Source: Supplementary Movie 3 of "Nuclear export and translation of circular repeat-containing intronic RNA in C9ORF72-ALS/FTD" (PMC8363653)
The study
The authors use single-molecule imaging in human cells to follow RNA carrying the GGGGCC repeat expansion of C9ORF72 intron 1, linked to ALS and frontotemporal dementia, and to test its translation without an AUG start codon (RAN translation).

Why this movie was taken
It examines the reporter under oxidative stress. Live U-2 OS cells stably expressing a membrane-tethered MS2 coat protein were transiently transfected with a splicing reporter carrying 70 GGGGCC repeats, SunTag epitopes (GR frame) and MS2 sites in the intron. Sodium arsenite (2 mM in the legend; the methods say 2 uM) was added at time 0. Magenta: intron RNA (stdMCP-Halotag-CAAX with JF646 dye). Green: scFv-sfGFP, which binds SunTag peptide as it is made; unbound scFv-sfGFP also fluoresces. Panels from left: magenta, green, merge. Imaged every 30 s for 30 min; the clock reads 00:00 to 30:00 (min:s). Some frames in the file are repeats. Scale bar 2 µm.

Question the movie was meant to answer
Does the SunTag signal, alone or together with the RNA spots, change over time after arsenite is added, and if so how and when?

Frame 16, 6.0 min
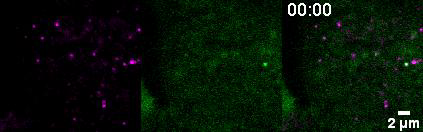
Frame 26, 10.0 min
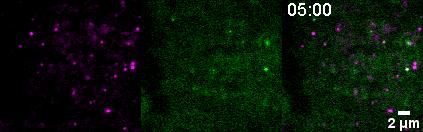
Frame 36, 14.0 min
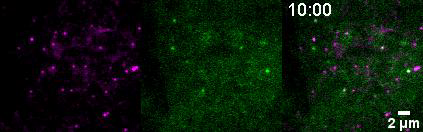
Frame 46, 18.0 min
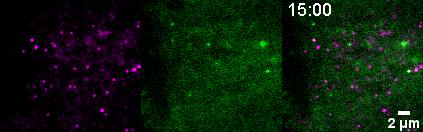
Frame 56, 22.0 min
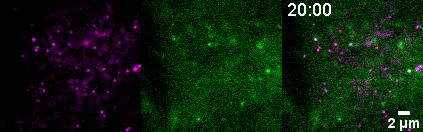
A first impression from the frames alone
A tracked, tethered repeat RNA switches from SunTag-silent to positive and keeps gaining peptide. Seen: this RNA is visible without SunTag for about the first 11 min of arsenite, shows a first coincident signal at about 11:30-12:30, flickers, is distinct by 17:30-20:00 and is among the clearest paired sites at 30:00. Known: integrated-stress signalling can favour GGGGCC repeat translation. Inference: because the molecule was already in view, arrival of an RNA already being translated does not explain it. The slow ramp suggests ribosomes load faster than chains leave, or that they slow or stall in the repeat or SunTag array so peptide builds up. An 11 min lag could be a rare stochastic first initiation or the time needed for stress signalling. A gradual approach of the RNA toward the focal plane is the main alternative.

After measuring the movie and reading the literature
A waiting repeat RNA slowly gains peptide signal
One disease-repeat RNA held at the cell membrane was already in view with almost no peptide signal when arsenite was added, and over about 24 minutes peptide signal built up on it while its own brightness showed no lasting change; whether arsenite caused this is untested.

The cause cannot be tested here: no vehicle-treated, ISRIB or run-off movie exists, and Movie 2's single RNA is already translating when it begins. What follows is one RNA in one cell.

Only a few percent of C9ORF72 repeat introns are translated at any time. When stress raises output, active RNAs may simply carry more ribosomes, or silent RNAs may be recruited. The paper reports more active sites and brighter ones from 7 min of arsenite, but I found no single RNA followed through the change.

This RNA sits near the left cell edge and is visible in every frame after arsenite. An automatic linker recovered the same 61-frame path with no jump above 2.2 pixels. Peptide signal starts near zero (8 grey levels), is weak at 3-11.5 min (14-18), and reaches 40 at 11.5-15 min, 62 at 18-21 min and 80 from 24 min. The first reader was essentially right, with two corrections. The RNA is not fully silent until 11 min: averaged signal exceeds all 150 displaced-track controls from about 3 min, although another RNA shows a similar faint reading. Gain after 24 min is not resolved.

RNA intensity has no trend, its width is constant, and RNA and peptide fluctuations are uncorrelated, which argues against focus; the RNA was brightest at 18-21 min, but dimmed later while peptide rose. A reference peptide site does not brighten. Of about 35 initially silent tracks, 4 rise, this one included, and about 31 stay low, including equally bright RNAs. A neighbouring RNA arrives at 12:00 and stays separate and silent. Two tracks switch off. So switching on is the exception among these RNAs, not the rule.

Seen: an RNA already in place came to carry peptide signal, in several steps or a ramp. Inferred: that this is translation, from the paper's puromycin test on other cells. Untested: arsenite as trigger, and the mechanism. GR synthesis is slow, with a 13.5 min median run-off in later work, which fits slow build-up. But SunTag lies after the repeat, so pausing inside it delays signal and cannot itself add it.

Fig. 5e circles what is, by position, this RNA at 13 min; its panels stop before most of the rise. The nearest known result is silent-to-translating conversion of canonical tethered mRNAs without stress, within 1-5 min. What is new is one slower onset trace on a repeat intron during arsenite. The next test is waiting times of silent repeat RNAs with vehicle, arsenite, and arsenite plus ISRIB, then harringtonine after onset.

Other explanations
1. Ordinary stochastic first or renewed initiation, unrelated to arsenite: 0.45, compatible with the best explanation. Tethered canonical mRNAs switch from silent to positive without stress; here only 4 of about 35 rise and 2 switch off. Against: positive sites look more numerous later, but by eye and without vehicle.
2. Gradual approach to the focal plane: 0.05. RNA intensity and width show no trend, and detrended RNA and SunTag are uncorrelated; the RNA maximum at 18-21 min is the only point in favour.
3. Swap with another RNA: 0.04. Steps are 2.2 px or less; the neighbour is 7 px away and stays separate. A second RNA hidden in the same spot is unlikely because RNA intensity has no upward trend.
4. Mature SunTag peptide or GR aggregate sticking to the RNA or membrane: 0.15. A free green spot passes near at 10:00. Against: long co-movement with the RNA. Needs puromycin; not run.
5. Exposure gain, display change or brightening of free scFv: 0.02. Green background rises about 1.7-fold in all, but the reference site does not rise and most RNAs stay near zero.
6. Slowed elongation or stalling downstream of the repeat, holding chains without extra initiation: 0.25, compatible with new onset, not separable without a run-off experiment.

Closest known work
Nearest: PMC4889334 (Yan 2016; opened in passages): tethered single mRNAs with SunTag. 56% of newly tethered mRNAs arrive silent and convert, usually within 1-5 min; polysome build-up is measured, on/off cycling is reported, and 5-10% stall. Same: silent-to-positive switch and build-up on a tracked tethered RNA. Differs: canonical AUG mRNA, no stress. Left as new: one per-RNA onset trace for a repeat intron during arsenite, slower than that 1-5 min.
PMC10495369 (2023 follow-up; opened in part): AUG-driven (GGGGCC)70 reporters; GR elongation about 15-fold slower, median run-off 13.5 min. Same: GR frame, SunTag, tethering. Differs: run-off and FRAP rather than onset; no arsenite in the parts read.
PMC5754368 (2018; opened in passages): bulk luciferase, arsenite raises GGGGCC repeat translation through phospho-eIF2alpha over 6 h. Differs: no single molecules in the parts read.
PMC5722904 (abstract only): integrated stress response enhances C9 RAN translation.
PMC13090027 (abstract only): SunTag modelling of linked initiation and elongation.
Source PMC8363653 (opened): population increase and this same site circled.

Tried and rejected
Focus drift, gain or display change, bleed-through, track swap and duplicated frames were tested and rejected. A single on-step was rejected by BIC; a ramp and several steps could not be separated. Extending the track before arsenite was rejected as ambiguous. Movie 2 cannot serve as a waiting-time control because its RNA starts positive. Not possible: vehicle, ISRIB, puromycin or harringtonine comparison, and a chain count (no single-peptide calibration). Checks failed on a missing library.

